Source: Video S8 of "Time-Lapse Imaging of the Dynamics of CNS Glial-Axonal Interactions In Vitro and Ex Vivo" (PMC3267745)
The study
The authors image fluorescently labelled cells of the oligodendrocyte lineage together with axons, in mouse spinal cord cultures and in explanted spinal cord, to study how axons become ensheathed.

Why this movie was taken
It is part of the explant imaging. Mouse neurospheres carrying farnesylated GFP (green, labels cell membranes) were injected into the spinal cord of shiverer mice, which lack myelin basic protein and compact CNS myelin. The hosts also express CFP in axons (Thy1-CFP), detected in a separate channel; it may not be visible here. About 8 days after transplantation the unfixed cord was removed, kept in warm oxygenated medium and imaged with a Zeiss 7MP two-photon microscope (20x water objective). Single panel, 6 frames. The caption calls it a time-lapse over a z-stack with 1 µm steps; it is unclear whether successive frames are time points, depths or both. Frame interval and scale bar are not given.

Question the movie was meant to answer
What do the membranes and processes of transplanted cells look like in the explanted cord, and how do they differ from frame to frame?

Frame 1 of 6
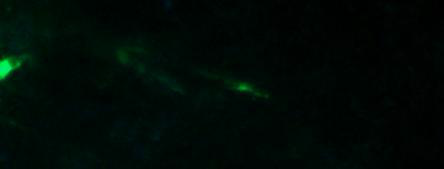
Neural precursors grafted into a shiverer spinal cord have survived about eight days and put membrane out into the host tissue. Farnesyl-GFP is lipid-anchored to the inner face of the plasma membrane, so it outlines grafted cells down to thin processes while host cells stay dark. In normal cord, oligodendrocyte precursors probe their surroundings with motile processes, and differentiating cells wrap selected axons, with myelin basic protein zippering the wraps into compact myelin. Shiverer oligodendrocytes lack that protein; they sometimes ensheath axons but cannot compact the wraps (PMC3401123), which leaves room for donor cells able to do so. Not every donor cell takes that path: in related grafts into shiverer cord, many neurosphere cells became astrocytes, especially near the injection site (PMC4024314). The movie asks what shape the donor membranes take here and whether they differ between frames.

The labelled membrane is now sparse. One intensely labelled, compact structure, possibly a soma cut by the field edge, sends out a short tapering process. Further along lie a slender process with a brighter thickening and a fainter strand, forked at one end. The two run roughly parallel, as they might if following a fibre tract, but axons are not resolved, so ensheathment cannot be claimed. Nor is it clear that these pieces belong to one cell, since connecting membrane may lie outside this optical plane. The faint strand may simply lie deeper or shallower.

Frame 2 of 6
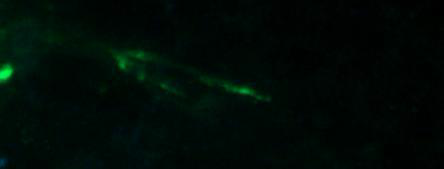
The donor membrane now reads as a single branched process: the two strands that looked separate meet at a fork, where one short arm runs on through a faint stretch into the slender process with the thickening, and the other breaks into a row of bright patches. This strengthens the case that they belong to one cell. A dim trail leads back from the fork, perhaps the parent process, but it passes to one side of the soma-like body, so that body is not clearly its source. Beyond the end of the patchy arm, a very faint haze hints at more labelled membrane outside the plane.

Near-parallel branches would suit contact with neighbouring axons, though none is resolved. Branching alone does not name the cell, since astrocytes also extend branched processes. The patches could be local membrane swellings or places where a winding process crosses the plane.

The soma-like body meanwhile shrinks without dimming and its short process disappears. Because the fork sharpens as that body is cut smaller, while the slender process and its tip move only with the small shift of the whole scene, a small step in depth explains this better than growth and retraction, though real motility cannot be excluded.

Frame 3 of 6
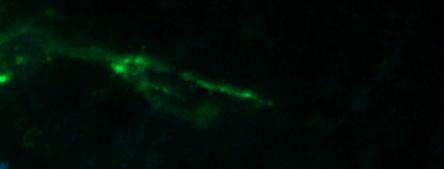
The donor cell's parent process now shows up as a broad, continuous band. It runs back from the fork and, with a fainter strand at its near end, arches over the shrinking soma-like body, confirming that the dim trail was labelled membrane. The fork itself is less simple than I described: its bright patches ring a darker centre. Because farnesyl-GFP marks membrane rather than cytoplasm, this could be a flattened expansion or small cell body cut through its middle, or branches looping around unlabelled tissue.

The slender process is lit along more of its length, yet its tip only shares the small shift of the whole scene, so the cell has not visibly extended it. Below the second branch a third, fainter strand leaves the fork region and leads toward a diffuse patch, where only a trace of haze lay before; this is probably membrane just out of focus.

The soma-like body dwindles to a small spot among scattered puncta, still bright, so it may be only a swelling or the cap of a cell. Such widespread changes around a fixed branch layout again favour a depth step. A very faint streak in the other channel, possibly a CFP axon, lies far from the branches, and nothing here shows wrapping.

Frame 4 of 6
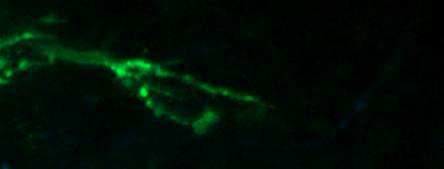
The donor cell proves to have at least three branches beyond the fork. A beaded process descends from it and ends in a lobed membrane expansion, where a diffuse patch lay before; the second branch is a separate strand, dim between the other two. The slender process is almost continuous back to the fork, and the ring around a dark centre persists, so it is a real feature of the membrane. The parent process divides at its other end too: one strand angles away from it, and a string of beads lies where the soma-like body was, so that body now reads as beaded membrane rather than a clear soma.

The lobed end could be an exploratory, growth-cone-like tip, a flattened sheet, a membrane bleb or a small cell body. The beads may be ordinary varicosities, though beading can also signal stress in explanted tissue. Because the blurred patch sharpened nearly in place and the slender tip only shared the scene's shift, depth still explains this better than growth.

The faint oblique streak in the other channel, possibly a CFP axon, becomes clearer too. A host fibre would hardly appear by growth at this moment, so its sharpening also points to a change of depth. It lies well away from these branches, so it offers no evidence of ensheathment.

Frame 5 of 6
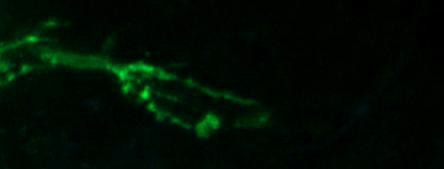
The donor cell's branches keep their layout while more of its membrane comes into view at their far ends. A new elongated patch with a bright outer spot lies just beyond the lobed expansion and below the slender process's tip. A diffuse haze was there before, so this membrane probably came into focus, as the lobed end did earlier. It may be a further stretch of the beaded branch or the slender branch's ending turning deeper; no bridge settles which. A short side branch also begins to show beside the parent process.

The lobed end now resolves into rounded lobes around a darker cleft, which suits a folded or curved membrane sheet better than a solid varicosity. Its beads keep their order and spacing, with no sign of the process breaking up.

The ring at the fork keeps its dark centre, but its lower rim dims and breaks into spots, which fits looping branches slightly better than a cell body. The slender tip looks slightly shorter, but retraction cannot be separated from depth. The possible axon dims by about half yet can still be followed as a curved line, about three parent-process widths from the nearest branch, so ensheathment has no support here.

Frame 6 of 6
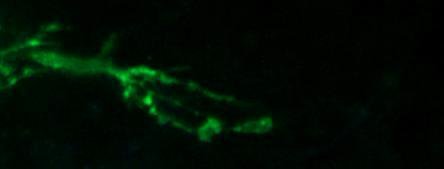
The donor cell's newest membrane patch now resolves into an elongated profile with a bright outer end and a thin brighter outline around a dimmer interior, as expected when a plane cuts a hollow or folded membrane. Its outermost edge is cut off by image compression, so whether the outline closes there is uncertain. It tapers toward the lobed expansion, so I now lean toward it being a further stretch of the beaded branch, though the gap to that branch is as dim as the gap to the slender one. A sleeve starting around an axon could look like this, but so could a flattened process tip or a bleb, and no axon is resolved inside.

The slender branch's far end dims, leaving a faint trace along its former course, which suits membrane leaving focus better than retraction. A short side branch strengthens beside the broad parent process and appears to join it, and the parent process itself brightens at its near end with little change in width.

Across the six frames, the cell shows a thick parent process splitting into beaded and smooth branches with expanded endings. Most differences between frames fit successive depths; neither motility nor ensheathment is demonstrated.

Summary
Neural precursors grafted into shiverer spinal cord survive about eight days and build a branched membrane arbor, outlined by farnesyl-GFP. No frame interval is given, so times can only be frame numbers. In frame 1, only a soma-like body and two apparently separate strands are visible. By frame 2 the strands meet at a fork, and in frame 3 a broad parent band leads back from it. In frame 4 a beaded branch ends in a lobed expansion, and the soma-like body has given way to a string of beads near the band's other end. In frames 5 and 6 a second, elongated ending appears beyond the lobed one, while the slender branch's far end fades.

Haze preceded both endings, and the fork and beads kept their arrangement under a shared shift of about a quarter of the band's width per frame. A host streak in the other channel, possibly a CFP axon, takes part in that shift and comes into view in frame 3, is clearest in frame 4 and then dims. Successive depths therefore explain most changes better than growth. In other work, donor cells in shiverer cord made the missing myelin basic protein and extended myelin-like sheaths, while many others became astrocytes near the injection site (PMC4024314); no wrapping is visible here.

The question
The movie answers partly. It shows what the donor membranes look like: a broad band leading to a fork, smooth and beaded branches, and lobed or rimmed endings, clearest in frames 4 to 6. The connections emerge in frames 2 and 3. More branches and endings become visible from frame to frame, while the soma-like body shrinks away and later the slender tip fades. Whether any process moved is not answered, because depth and time cannot be separated, although depth fits better. Ensheathment is not shown either: the only possible axon, the streak in frames 3 to 6, stays several band widths from any branch where it can be traced. The cells' lineage also remains unproven.

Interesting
First, the broad band brightens at its near end by frame 6 into a tapered, filled profile, with little change in width and with processes at both ends. I have called it a parent process, but it could be a flattened, elongated cell body, perhaps of a bipolar precursor, or a thick astrocyte process. In related grafts, thick processes were read as typical of astrocytes and fine ones of oligodendrocytes (PMC4024314). Confidence is low; a nuclear dye and staining for Olig2, NG2 and GFAP would test this.

Second, the two endings show brighter rims or lobes around dimmer interiors (frames 5 and 6). They could be folded sheets, early sheaths, endfeet on vessels or membrane blebs, which donor astrocytes and oligodendrocytes form in culture (PMC4024314). The shape is moderately certain for the lobed end, less so for the second, whose outer edge is cut by compression; the meaning is uncertain for both. Staining for myelin basic protein, axons and vessels, followed by electron microscopy, would separate these.

Third, one branch is beaded while its neighbour is smoother, and the beads persist through frames 4 to 6. If the frames are time points at all, this argues against rapid fragmentation, but could reflect varicosities, axon contacts or mild stress. Confidence is moderate in the pattern, low in its cause; repeated time-stamped full stacks, compared with promptly fixed cord, would help.

